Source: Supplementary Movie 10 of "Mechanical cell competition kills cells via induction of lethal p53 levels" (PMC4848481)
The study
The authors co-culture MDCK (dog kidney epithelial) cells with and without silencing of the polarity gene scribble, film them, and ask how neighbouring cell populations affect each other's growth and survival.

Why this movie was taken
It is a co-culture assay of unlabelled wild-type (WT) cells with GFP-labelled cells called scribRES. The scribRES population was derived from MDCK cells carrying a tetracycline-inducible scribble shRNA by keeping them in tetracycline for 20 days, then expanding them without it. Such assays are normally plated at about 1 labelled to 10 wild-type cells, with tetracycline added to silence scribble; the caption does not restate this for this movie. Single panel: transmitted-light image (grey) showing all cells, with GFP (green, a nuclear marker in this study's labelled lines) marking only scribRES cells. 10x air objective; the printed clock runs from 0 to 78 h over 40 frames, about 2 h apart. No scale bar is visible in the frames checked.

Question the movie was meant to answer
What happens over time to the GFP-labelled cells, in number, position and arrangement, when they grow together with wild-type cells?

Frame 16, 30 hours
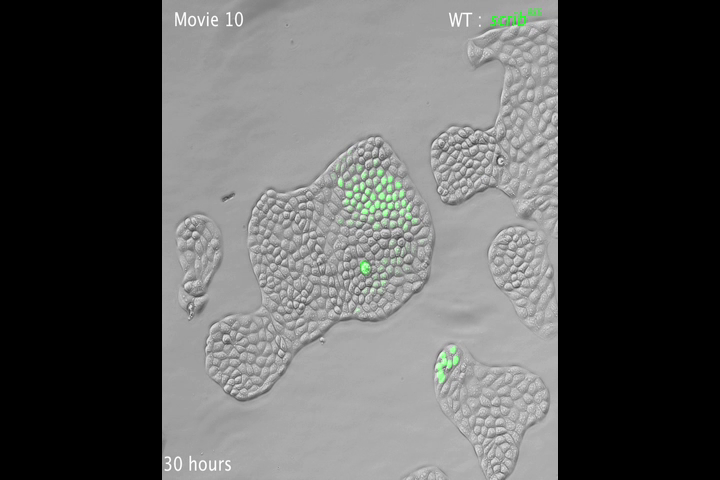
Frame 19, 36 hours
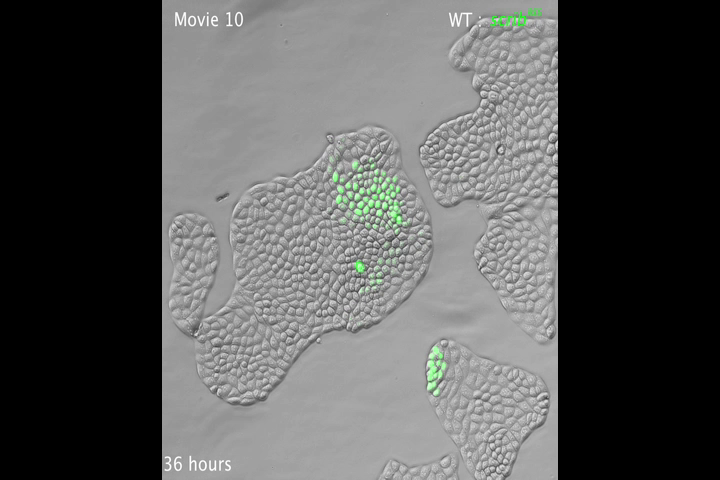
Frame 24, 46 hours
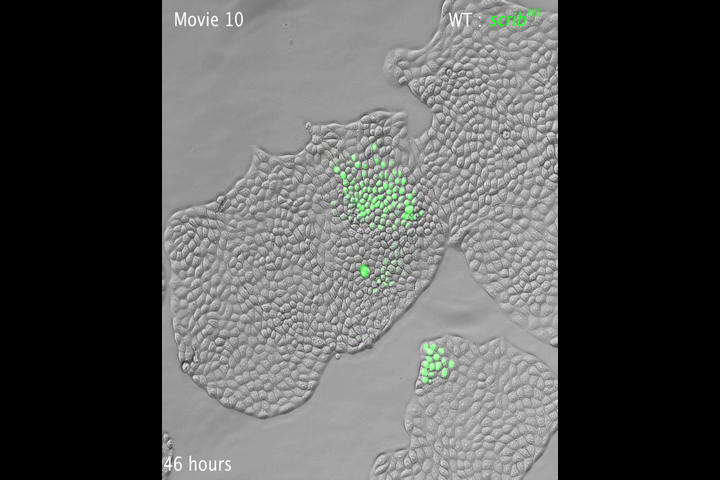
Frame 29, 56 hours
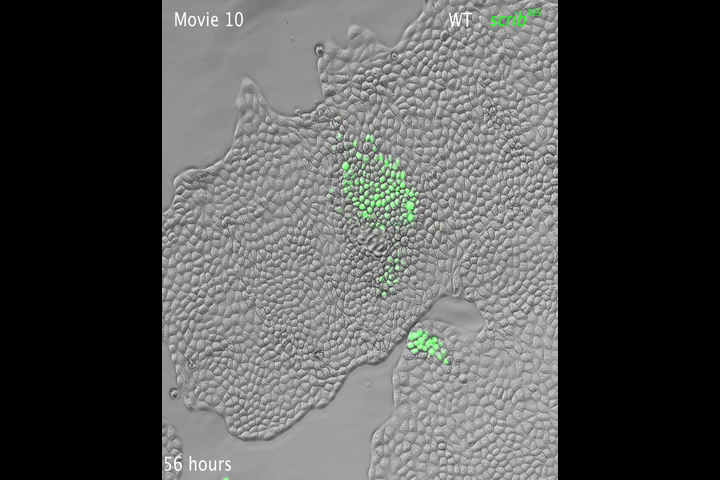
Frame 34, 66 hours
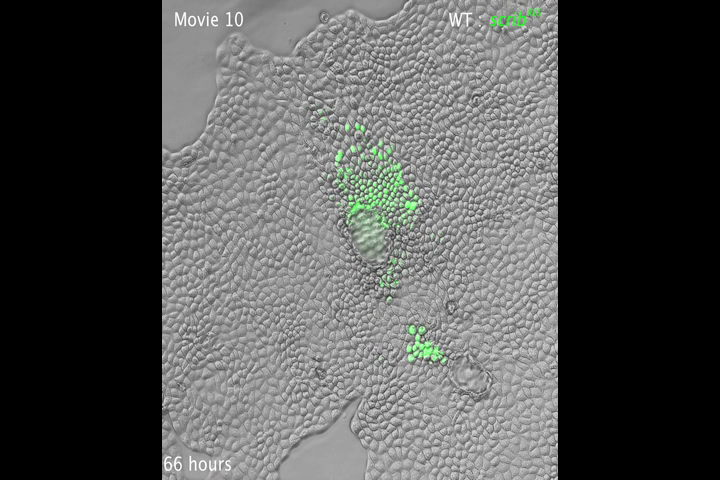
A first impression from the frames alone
ScribRES cluster compacts while its wild-type neighbours are still large and free surface is close by. Between 46 and 56 h the scribRES cells contract from a loose, roughly triangular group into a tight clump of small, touching nuclei. The wild-type cells of the same colony remain visibly larger and flatter, and open surface still lies a few cell widths away. General sheet crowding therefore does not easily explain the packing. Earlier work links scribble-silenced losers to compaction by wild-type cells followed by p53-dependent death. One inference is that scribRES cells still undergo the compaction step but mostly survive it, so squeezing and killing would be separable. Alternatives are high sister cohesion, tension at the group border, or an inherently smaller cell size.

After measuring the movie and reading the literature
One competition-resistant scribble cell group packs more tightly
In 1 of 2 larger groups, in one film, cells lacking the polarity protein Scribble and selected to withstand competition became about 20% more closely spaced in hand counts and largely persisted, while adjacent normal cells stayed larger; a pure normal colony in the same film was about as tightly packed, and the cause is untested.

The tests that would decide this cannot be run here: there is no membrane label, no density-matched labelled wild-type clone, no pure scribRES movie and no p53, caspase or force data. The one available comparison, a pure wild-type colony in the same movie, came out against special packing.

Cells that lose Scribble are normally crowded by wild-type neighbours and die. ScribRES cells have lost Scribble but were selected to survive. The question was whether one small scribRES group is squeezed while its wild-type neighbours remain roomy.

One of two larger clusters did tighten. In hand-marked nuclei the mean distance to three neighbours fell from 8.5 px at frame 24 (15 nuclei) to 6.7 and 6.9 px at frames 28 and 29 (20 nuclei each). Wild-type cells of the same colony were 10.8 px apart at frame 24 (19 cells); only six were marked at frame 28. The second scribRES cluster did not tighten.

The group hardly shrank: its footprint went from 825 to 788 px2, with a transient maximum of 924 at frame 25. Density rose mainly through more nuclei in a similar area. Two automatic counters show a weaker, unsteady change, and by both, frame 20 was close to frame 29, so frames 24-25 are partly a loosened baseline.

Free space does not make tight packing surprising. A pure wild-type colony surrounded by bare surface was spaced at 7.6 px (28 cells), overlapping scribRES at frame 29, and the isolated scribRES group was already at 8.1 px. The cluster itself formed the free edge until about frame 29, and labelled fragments show some loss. Green area nevertheless persisted, 693 px2 at frame 29 and 581 at frame 38; single cells were not tracked.

The best account is growth of a cohesive group that spreads little, with some reshaping by moving wild-type cells. Active compaction is possible but not shown.

By eye, scribKD clones compact in all three wild-type co-cultures opened, and one p53-null scribKD clone is narrowed yet survives. The paper measures compaction for scribKD, with high density only in surrounded clones, and reports that scribRES neither migrates on contact nor is eliminated. Supplementary Fig. 3d shows this cluster without measuring its density. Separating compaction from death is already part of its argument.

What remains new is narrow: one cluster suggesting that resistant cells may tolerate compaction. Measuring scribRES density in surrounded, peripheral and pure colonies beside labelled wild-type clones would test it.

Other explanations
1. Active compaction by wild-type neighbours, survived by scribRES (first reader): about 0.2. For: adjacent wild-type cells are larger; scribKD in competition exceeds wild-type density in the paper. Against: footprint -4%; cluster still at a free edge, whereas the paper ties dramatic compaction to surrounded clones; upper cluster does not tighten; paper reports no contact-induced migration for scribRES.
2. Ordinary MDCK colony-to-colony packing variation or shape fluctuation: about 0.2. For: pure wild-type colony with free surface all round is 7.6 px apart (n=28), overlapping scribRES at frame 29; the colony's baseline loosened at frames 24-25 and frame 20 was similar to 29 by automatic methods. This partly meets the reader's refutation test. Against: adjacent wild-type cells show no matching change (only 6 cells at frame 28).
3. Stratification, rounding or merging of bright nuclei: about 0.1 as main cause, likely contributes. For: nuclei overlap and the border darkens in frames 28-30. Against: transmitted-light outlines also look small and crowded.
E-cadherin-driven self-cohesion is less likely: the paper reports no E-cadherin elevation in scribRES.

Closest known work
Nearest: PMC4848481 (source, opened). Same cells and assay; reports compaction of scribKD above wild-type density and survival of scribRES. Left as new: only that 1 of 2 scribRES clusters tightened, which it films but does not measure in the passages read. PMC8137148 (opened): scribble-depleted MDCK loser density rises about fivefold in competition, ascribed to lower stiffness; no resistant line in the passages read. Not opened, abstract only: PMC8443275, human pluripotent variants corral and compress wild-type cells, which are eliminated; PMC13382627, Rpl24-knockdown MDCK losers.

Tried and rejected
Automatic counts disagree: watershed 15-17 nuclei at frames 24, 28 and 29, blob detector 24-29; hand-marked points were used and all are reported. Top-cluster footprint after about frame 33, and lower-cluster totals at frames 36 and 40, were discarded because out-of-focus green domes enter the regions. Bleaching or display change rejected: mean green 56-64 over frames 24-29. First isolated-colony crops missed the colony and were redone. Pixel sizes across movies were not compared.

